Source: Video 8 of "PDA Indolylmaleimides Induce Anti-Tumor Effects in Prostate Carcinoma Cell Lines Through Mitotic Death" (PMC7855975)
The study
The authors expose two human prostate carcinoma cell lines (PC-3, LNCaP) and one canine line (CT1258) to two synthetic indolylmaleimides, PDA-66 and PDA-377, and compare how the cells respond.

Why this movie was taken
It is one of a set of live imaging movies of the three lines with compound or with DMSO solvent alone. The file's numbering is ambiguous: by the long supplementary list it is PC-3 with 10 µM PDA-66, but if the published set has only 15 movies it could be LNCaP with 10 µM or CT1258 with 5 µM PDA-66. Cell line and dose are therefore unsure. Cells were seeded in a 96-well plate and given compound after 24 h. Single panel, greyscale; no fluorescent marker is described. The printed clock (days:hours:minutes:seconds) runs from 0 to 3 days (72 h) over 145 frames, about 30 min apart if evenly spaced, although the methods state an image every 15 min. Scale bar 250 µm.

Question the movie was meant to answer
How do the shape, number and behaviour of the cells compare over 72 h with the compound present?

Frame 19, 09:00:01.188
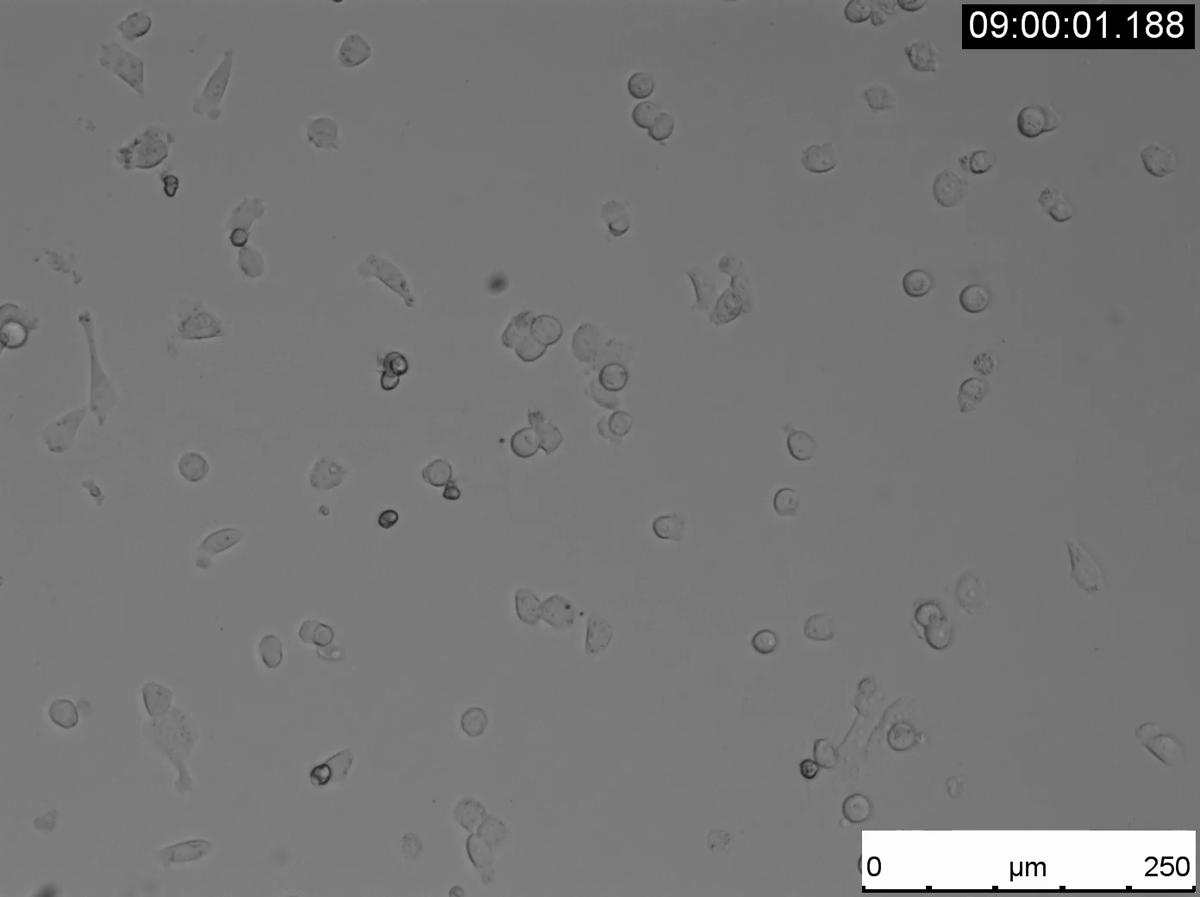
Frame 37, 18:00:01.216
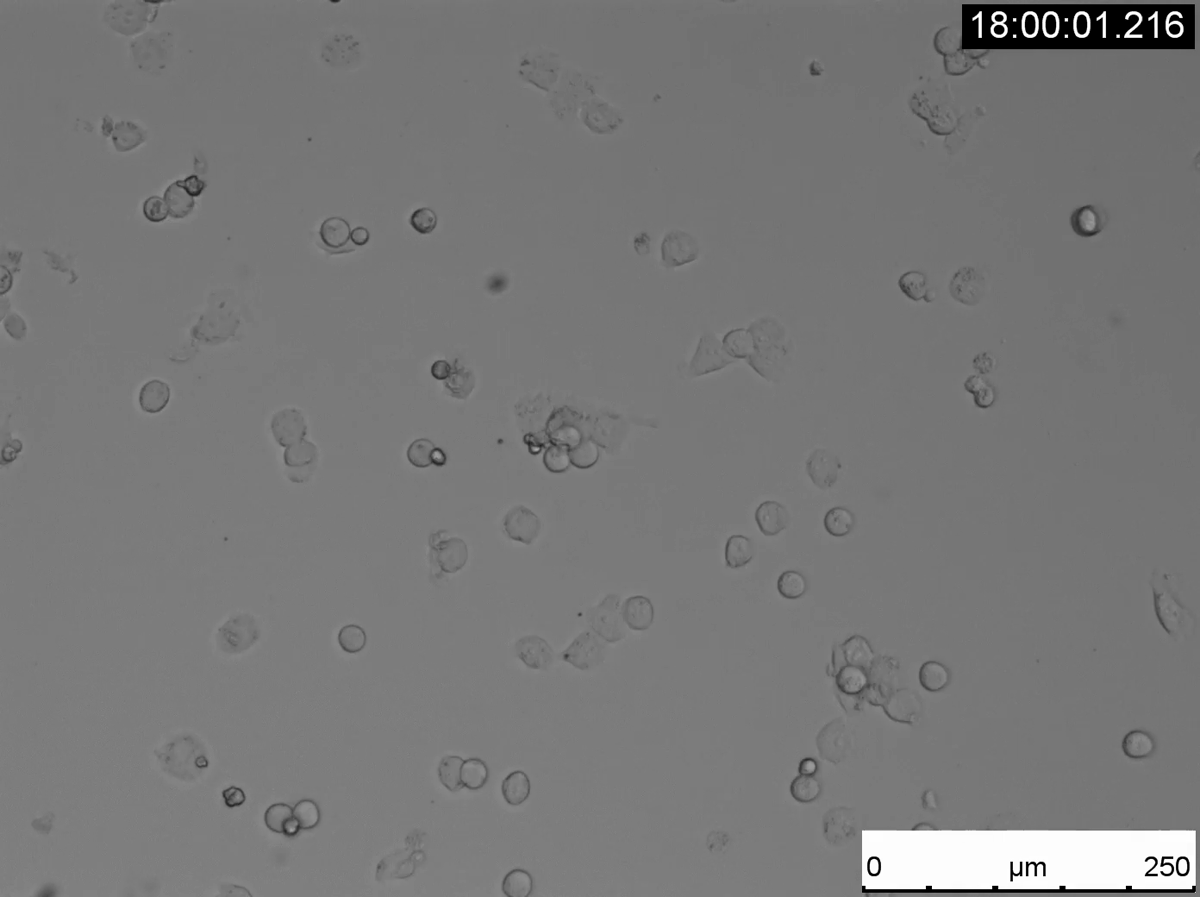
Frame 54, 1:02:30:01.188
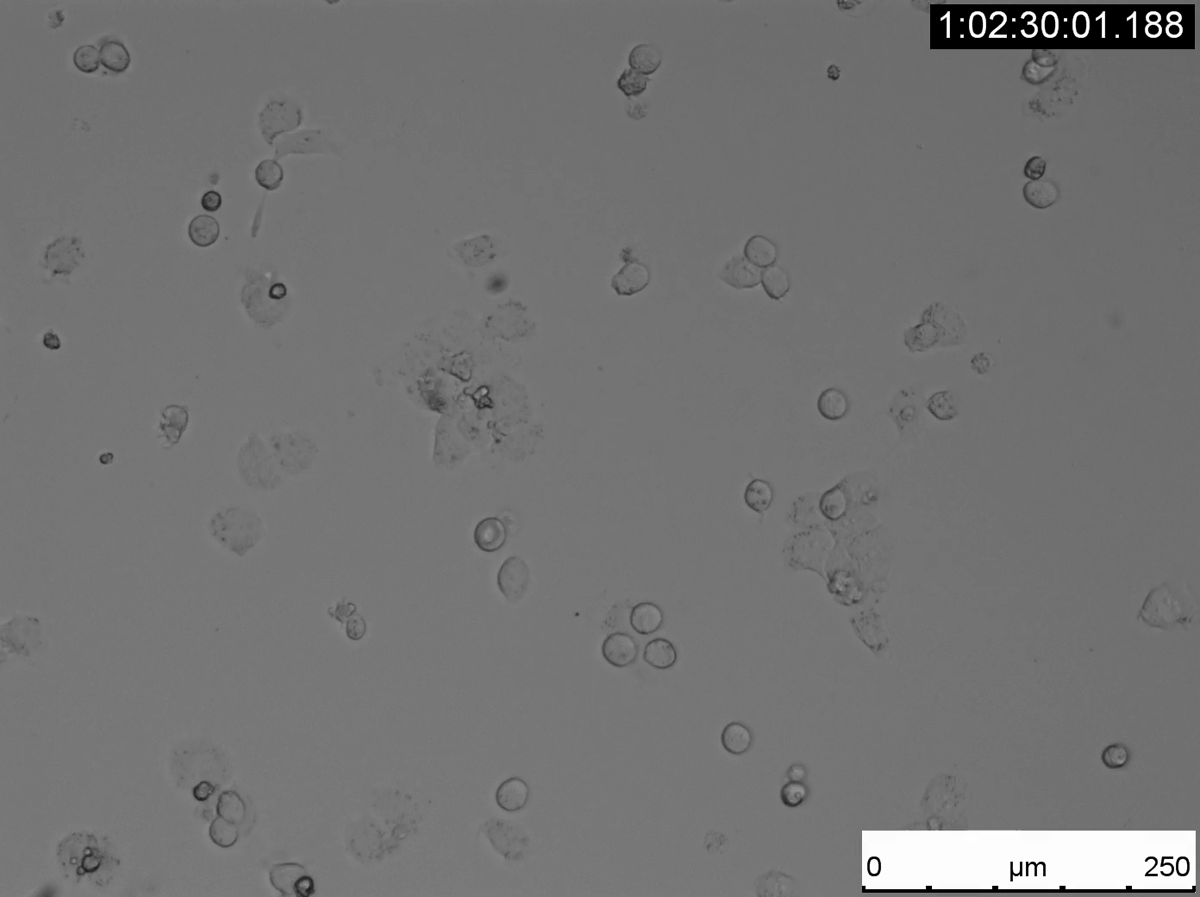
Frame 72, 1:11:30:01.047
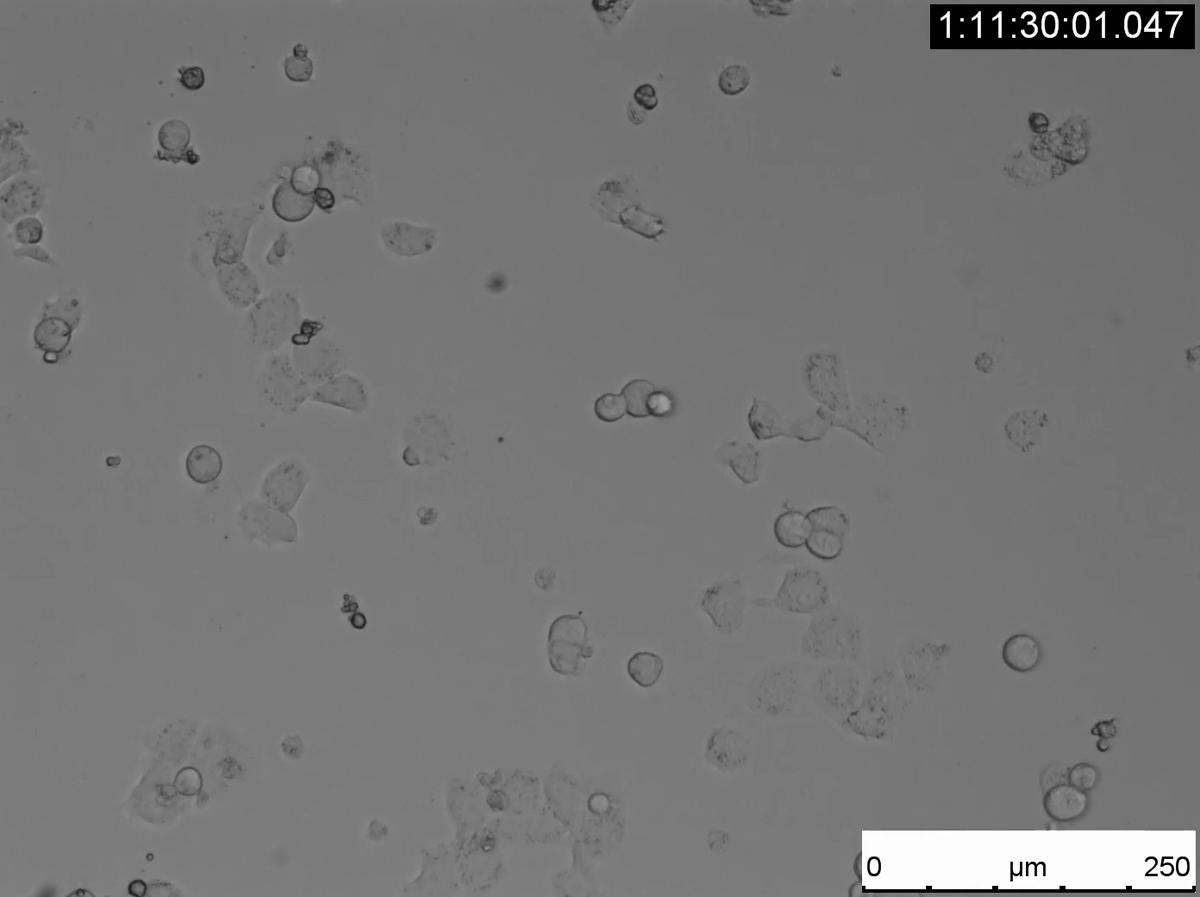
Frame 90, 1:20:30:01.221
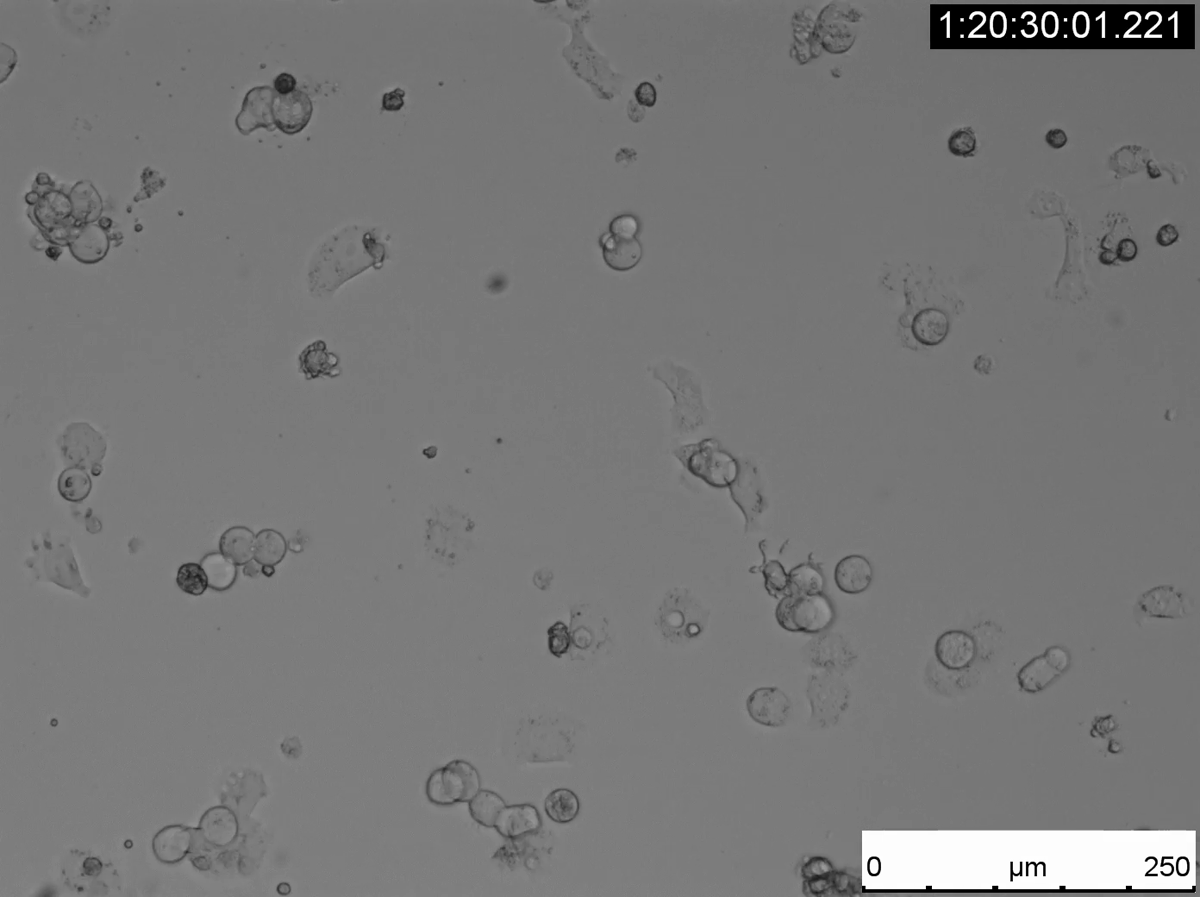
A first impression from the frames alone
Two waves of rounding about a cell cycle apart, with larger spheres in the second. Seen: spheres are abundant from about 9 to 26 h, flat cells predominate near 35.5 h, and spheres are abundant again by 44 to 45 h. Spheres are about 20 µm on day one, while some later ones exceed 30 µm. Inference: cells that slipped out of a first arrest undivided may replicate again and enter a second, larger and failed mitosis. The population swing would then be an endoreplication rhythm. The balance was judged by eye and could be sampling noise or movement across the edges.

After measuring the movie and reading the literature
Some drugged cells round twice, bigger second time
In this one drug movie, large round cells replace small ones in a second wave around 40-46 h, and two or three of four followed cells rounded, flattened without dividing and rounded again larger, though whether they copied their DNA in between was not tested.

The decisive tests are missing: no chromatin, S-phase or DNA-content readout exists for this greyscale movie, and no replicate well was available. What follows is about shape and size.

A cell that enters mitosis without a working spindle rounds up and waits; it may die, or slip back into interphase undivided. The first reader suggested that slipped cells round a second time, larger.

In this movie the size change is clear. Small spheres (17.5-24 µm) fall from about 33 per frame at 10-14 h to 2.7 at 40-46 h, while those of 24 µm or more rise from 0 to 15 and then decline. The total is less impressive: 13.8 at 33-37 h to 17.9 at 40-46 h, the same direction in five of five settings, but within counting noise in the stricter ones. Spheres above 30 µm are rare until late.

I followed four neighbouring spheres frame by frame. All four flattened undivided at 24.5-27.5 h. Two clearly rounded again, at 35 h and 39-40 h; a third probably did at about 43 h, in a cluster where one body blebbed and darkened; the fourth was lost. The isolated second-round sphere had about 1.75 times the earlier volume; the group average of 1.9 excludes small bodies by hand and is biased upward. The first round phase lasted only about four hours in three of them, and earlier rounding was not ruled out. A further sphere pinched unequally at 44.5 h.

Other movies limit the claim. None of three measured shows two waves at this timing. Video_9 gains some large spheres without a second peak; Video_2 does so only at 60-72 h, after having some early. Video_7, proliferating, has none above 25 µm before 52 h but a few later. Video_15 has large spheres at time zero.

Slippage followed by growth and a second mitotic-type rounding explains the tracked cells best. Growth without replication, swelling and late first-time rounding remain open for part of the field. No rhythm is shown.

The paper shows one slipping PC-3 cell (Fig. 2) and multinucleated cells (Fig. 1), lists further proliferation as a possible fate and suggests senescence. Figs 3-6, other assays by caption, were not opened. PMC5711930 already describes undivided second and third mitoses under nocodazole. What remains is a new, small case with a size measurement; cell line and dose (probably CT1258, 5 µM PDA-66) are inferred.

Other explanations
Growth without DNA replication before the second rounding (about 25%): not excluded; volume is not ploidy.
Late first-time rounders, larger after a longer interphase (about 15% as main cause of the population wave): likely contributes; spheres drift 19.5 to 21 µm within wave one. It cannot explain the tracked cells.
Swelling or dying round cells (about 15%): likely for some late spheres, and one body in the tracked cluster blebs and darkens at 42.5-45 h. Against: flat cells round within about an hour, hold 25-27 µm for hours, and one pinches.
Fusion (about 5%): against in the tracked group, whose members stay separately countable to about 42 h; not tested elsewhere in the field.
Sampling or edge traffic (about 5%): could make the small change in total; hardly the swap of size classes.
Detector artefact (about 3%): clusters are undercounted, but the overlay agrees with the eye.

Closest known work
PMC5711930 (opened in passages) is nearest: it states from earlier work that with nocodazole about half of the cells exit mitosis, endoreduplicate and enter second and third mitoses undivided; its own FUCCI data under tubulin agents plus an Aurora B inhibitor show S phase, re-entry into mitosis and repeated slippage. Same sequence, with the marker that is missing here. Left as new: this compound class and movie, and the sphere-size measurement.
PMC6274067 (opened in passages): review; cells lacking p53 re-enter the cycle more readily after slippage.
PMC2834648 (opened in passages): live slippage under a depolymeriser; no second mitosis in the passages read.
PMC9960874 (search opening only): polyploid giant cells by repeated slippage after doxorubicin.
PMC5085236 (search opening only): same compounds in canine lymphoma.

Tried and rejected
Low detector threshold (score >0.3) gave false circles everywhere. Total round count as proof of a second wave: too weak, confounded by clusters and dead bodies. Repeat of the timing in Videos 9 and 2: not found. Second rounding of the fourth tracked cell: lost. History of the isolated pinching sphere: lost under the scale bar. Third, still larger class (33-35 µm at 70-72 h): 2-3 spheres only, not claimed. In the first-wave region viewed, one sphere died at about 27 h and another flattened; no field-wide tally of fates was made.

